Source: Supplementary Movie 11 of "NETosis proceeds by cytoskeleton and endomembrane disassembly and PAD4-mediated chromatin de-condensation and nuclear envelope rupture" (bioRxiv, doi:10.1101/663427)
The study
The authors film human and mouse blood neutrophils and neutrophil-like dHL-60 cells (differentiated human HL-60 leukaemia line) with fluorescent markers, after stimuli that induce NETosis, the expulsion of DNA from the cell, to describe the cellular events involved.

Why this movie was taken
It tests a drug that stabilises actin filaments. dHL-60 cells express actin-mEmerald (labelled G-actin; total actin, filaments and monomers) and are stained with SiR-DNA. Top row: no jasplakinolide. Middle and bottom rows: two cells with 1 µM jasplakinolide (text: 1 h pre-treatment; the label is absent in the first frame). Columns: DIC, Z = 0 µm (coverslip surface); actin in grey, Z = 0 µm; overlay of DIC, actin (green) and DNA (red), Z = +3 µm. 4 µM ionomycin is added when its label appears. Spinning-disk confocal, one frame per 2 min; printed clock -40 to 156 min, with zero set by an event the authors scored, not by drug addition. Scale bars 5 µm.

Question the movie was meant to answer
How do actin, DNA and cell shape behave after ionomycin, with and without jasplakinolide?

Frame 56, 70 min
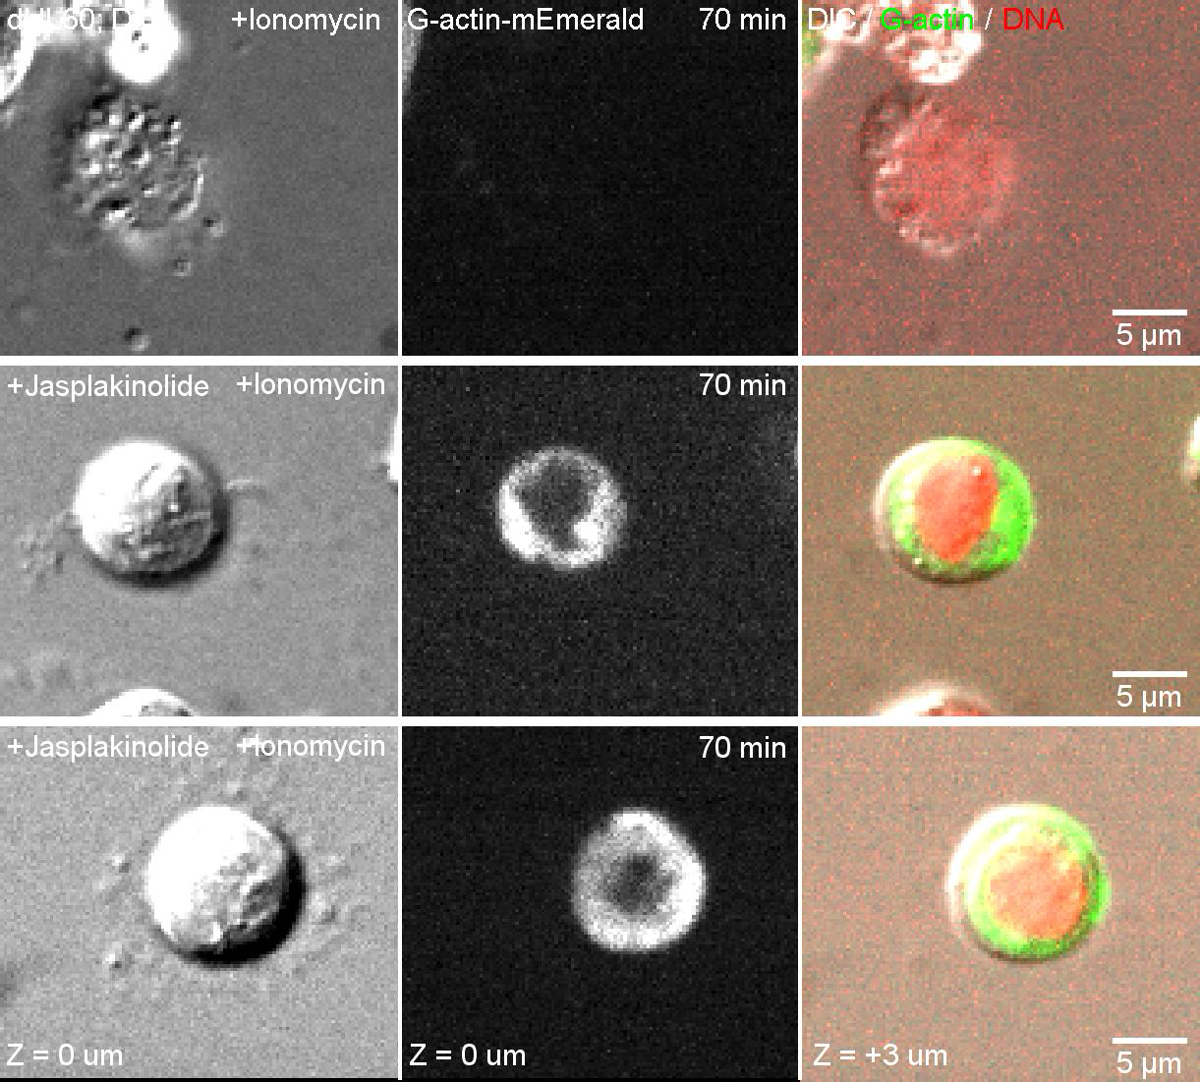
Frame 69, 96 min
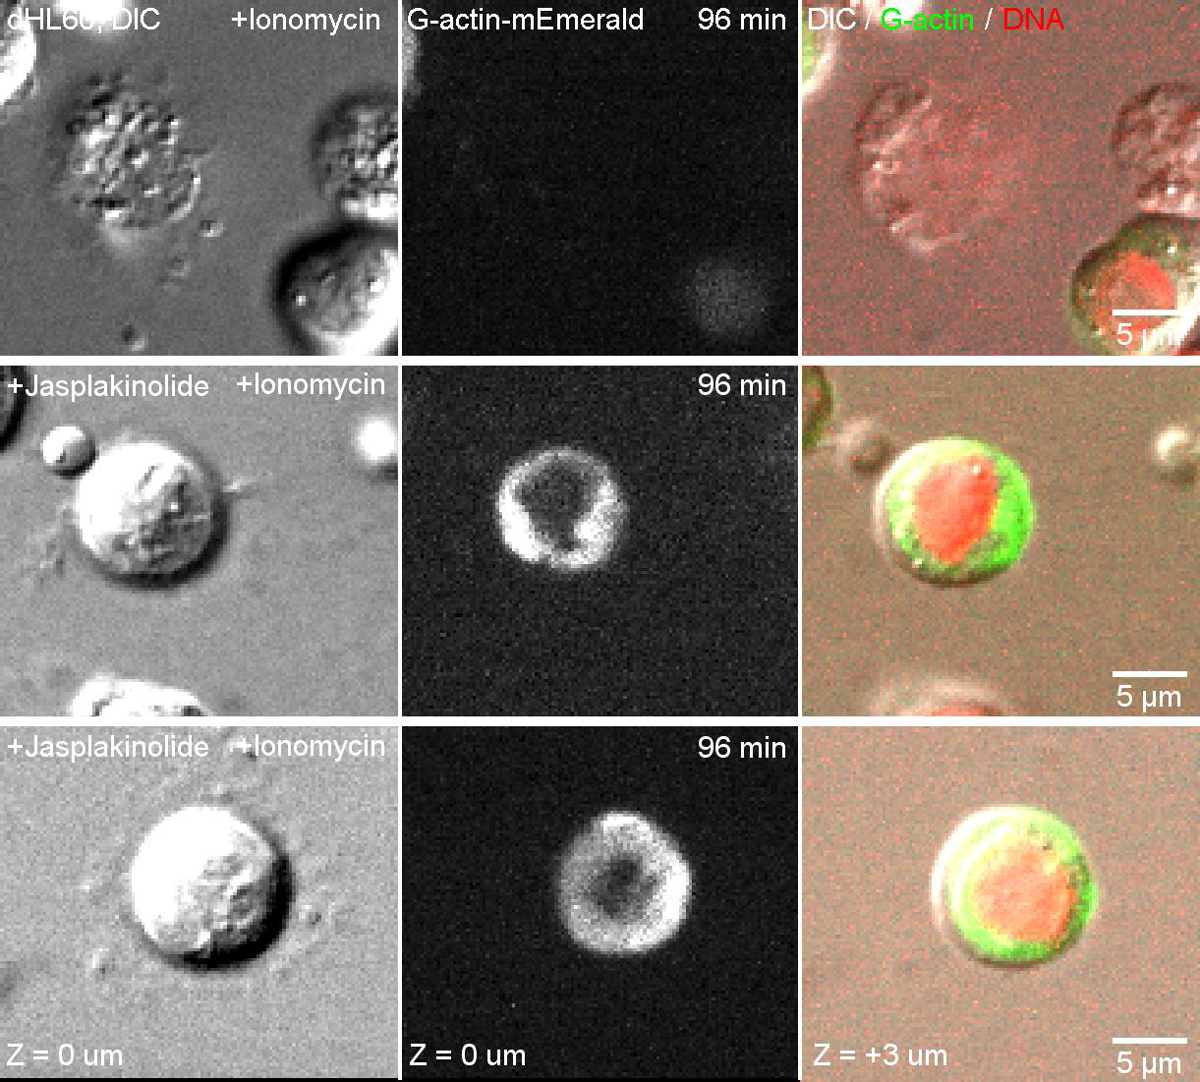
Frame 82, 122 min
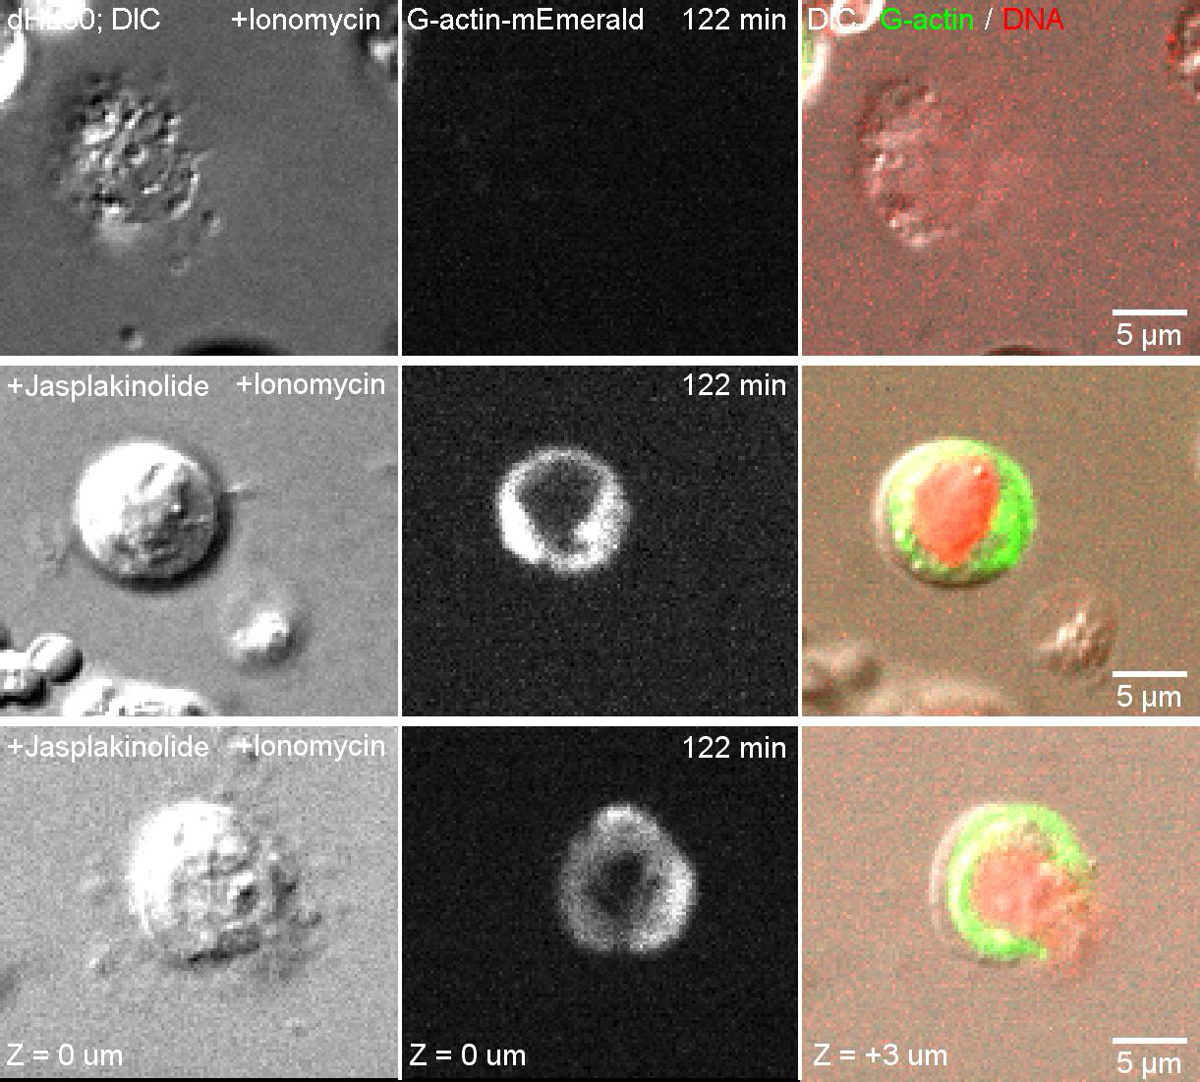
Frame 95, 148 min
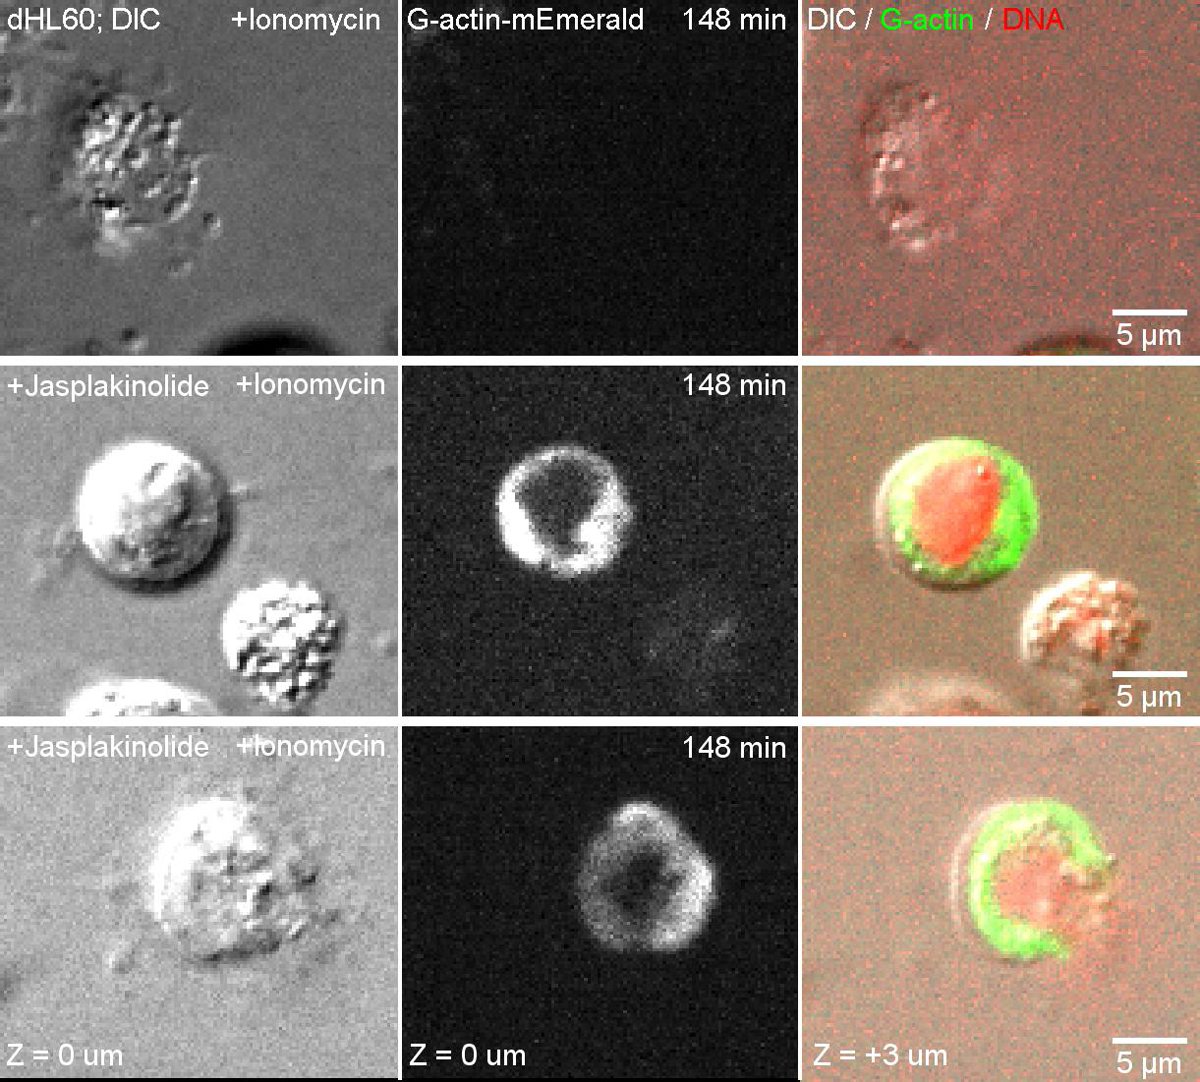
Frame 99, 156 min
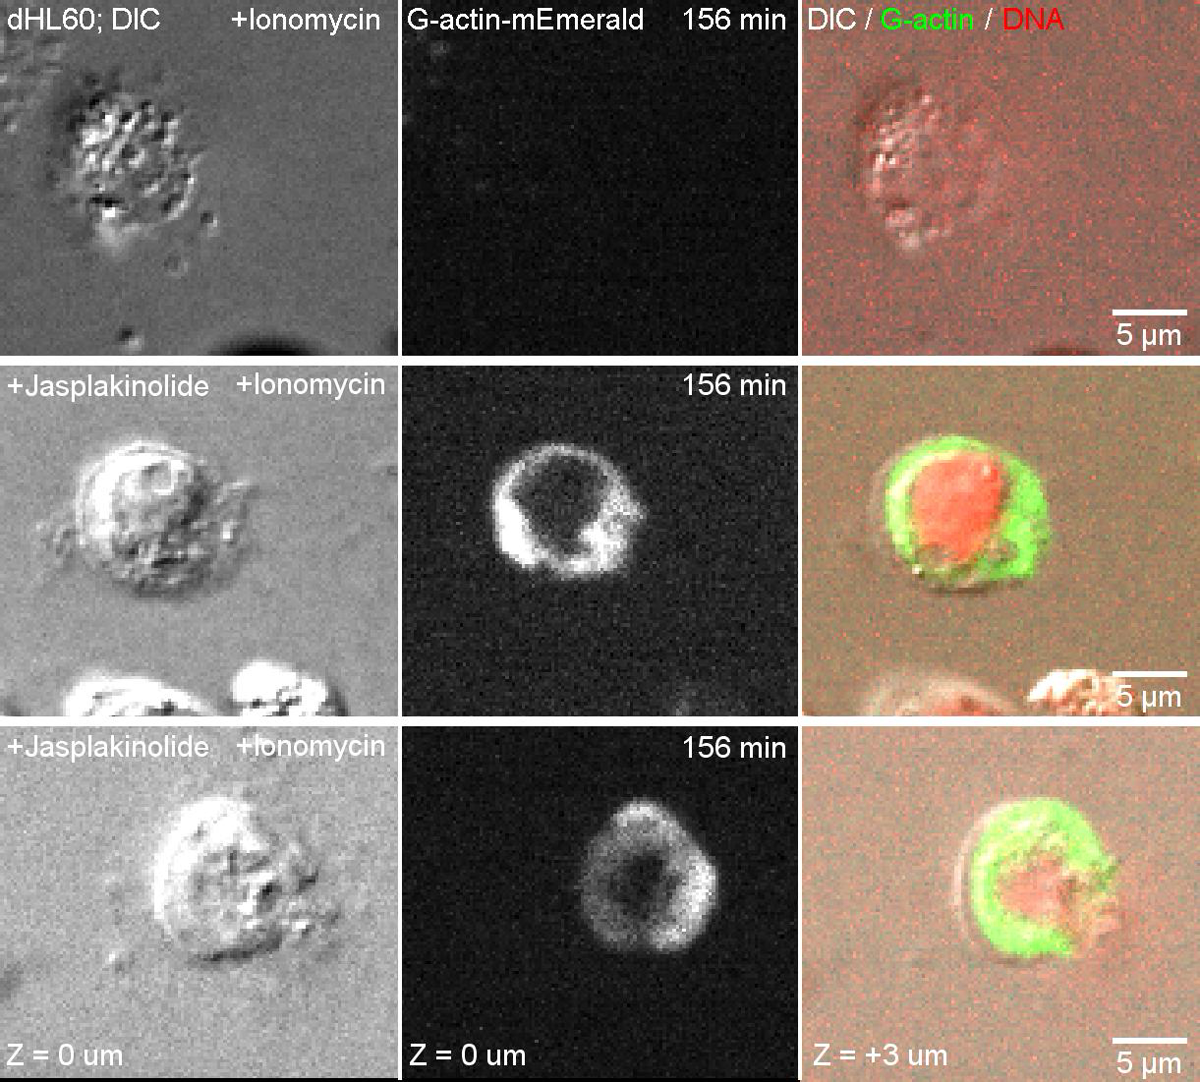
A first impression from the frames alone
Chromatin leaves through a single gap in a persistent actin shell that looks nearly closed at the glass. Between 100 and 102 min the actin ring at +3 µm becomes a crescent and DNA protrudes through the gap, then creeps out slowly while the basal ring stays nearly continuous. The shell may act as a mechanical cage that sets the exit site and the rate of release. Alternatively the gap simply marks where the membrane tore and the chromatin is poorly decondensed.

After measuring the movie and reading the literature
DNA escapes through one actin gap, already reported
In one of two filmed neutrophil-like cells whose actin was chemically stabilised, DNA came out on one side through a gap in the actin shell, which the authors already report; the film does not show that the shell chose the site or slowed the release.

Causation is untested: this film has no membrane marker, no z-stack and no manipulation of the shell, and the one control available speaks against the stronger reading.

Neutrophils in NETosis normally dismantle their actin before DNA leaves. Jasplakinolide keeps a thick shell. In 1 of the 2 treated cells in Movie 11, the ring at +3 µm opens into a crescent between 100 and 102 min and DNA bulges out. Actin falls below 40% over one contiguous arc of about 70 degrees, and outside DNA appears essentially on that side. At the glass, total actin falls about 30% in the same step, but the ring stays mostly continuous, with one notch. The observation is therefore confirmed for this cell.

The release is not simply slow. About 1.3 µm of the advance happens within one 2-min frame and about 1.1 µm in the next 36 min. A cell without jasplakinolide in Movie 13 does the same: a single membrane hole of similar angular width, a jump of the DNA front from 81 to 144 px in one frame, then only 153 px 15 frames later. One exit and a stalled aftermath do not require a stabilised shell. That the shell restrains DNA rests on the authors' population counts (Fig. 3H). The second treated cell keeps its DNA inside, but only about 4 min are filmed after its DIC change.

One edge of the future gap was dimmer than its flanks, falling from 0.76 to 0.47 of them over about 100 min. Three results weaken this as a predictor. The gap also swallowed an adjacent bright arc. The second treated cell has a dim arc without an exit by the last frame. In Movie 13 neither the membrane signal nor the DNA extent singled out the future hole. Since total actin is labelled, the nucleus may merely displace diffuse signal.

The finding is already in the source paper. The text says DNA escaped 'through a local disruption in the cortical actin network (Movie 11)', and the legend calls this row a NET 'released at a gap in the cortical actin'. Neubert et al., opened, report that rupture usually lies where the nucleus is near the membrane. My best explanation, inferred at about 65%, is local failure of membrane and stabilised cortex together, with chromatin expanding through the hole. What is left as new is a set of measurements on one cell.

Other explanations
1. Shell as a cage that sets exit site and rate: about 15%. For: one exit, early dim edge (1 of 1 exiting cell). Against: same single-hole, jump-then-stall pattern without the drug in Movie 13 (1 of 1 cell); a dim arc in the middle cell did not give an exit.
2. The gap only marks a membrane tear, and chromatin's own cohesion holds the rest: about 50%, overlapping the best explanation. For: Movie 13. Untested: no membrane label here.
3. Exit on the side where the nucleus is nearest (Neubert's rule): weakly fits the bottom cell (3-8 px difference); not seen in Movie 13, where DNA extent before rupture was not greatest at the hole (78-81 px there, 84-108 at 60-120 degrees; threshold-based, label text not excluded).
4. The early dim edge is the nucleus displacing diffuse mEmerald (total actin label): about 50%, not excluded.
5. Display artefact for the gap: about 3%; it opens in one frame on one side, unclipped.

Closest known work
Nearest: the source preprint 10.1101/663427 (opened in passages): same cell, same observation, same barrier reading. Left as new: only measurements from one cell. Its journal version PMC7132277 could not be opened.
PMC6138659, Neubert 2018 (opened): swelling chromatin breaks the membrane; rupture usually lies where the nucleus is close to it; jasplakinolide (10 µM) blocks NETosis when added early. Differs: human neutrophils with PMA, no actin gap in the passages read.
PMC7502743, Thiam reply (opened): early actin disassembly in NETosis, no gap.
PMC13293403 (not opened, search listing only): local cortical actin disruption where Anaplasma vacuoles abut the membrane.
PMC4471680 (not opened, listing only): elastase degrades F-actin in NETosis.

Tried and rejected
Green minus mean(red, blue) as the actin measure: falls where DNA is bright, replaced by green minus blue. Clipping and DIC shadow as the cause of the early dim edge: rejected. Slow release as proof of a cage: rejected by Movie 13. Dim actin as a general predictor of exit: not supported by the middle cell. Membrane thinning at the future hole in Movie 13: not found; CAAX there was 104-115 in the last frame before rupture and the lowest sector (71-76) lay elsewhere, at 285-330 degrees. Movie 12 carries no actin label; the Movie 8 and Movie 2 frames viewed show no usable exit site.

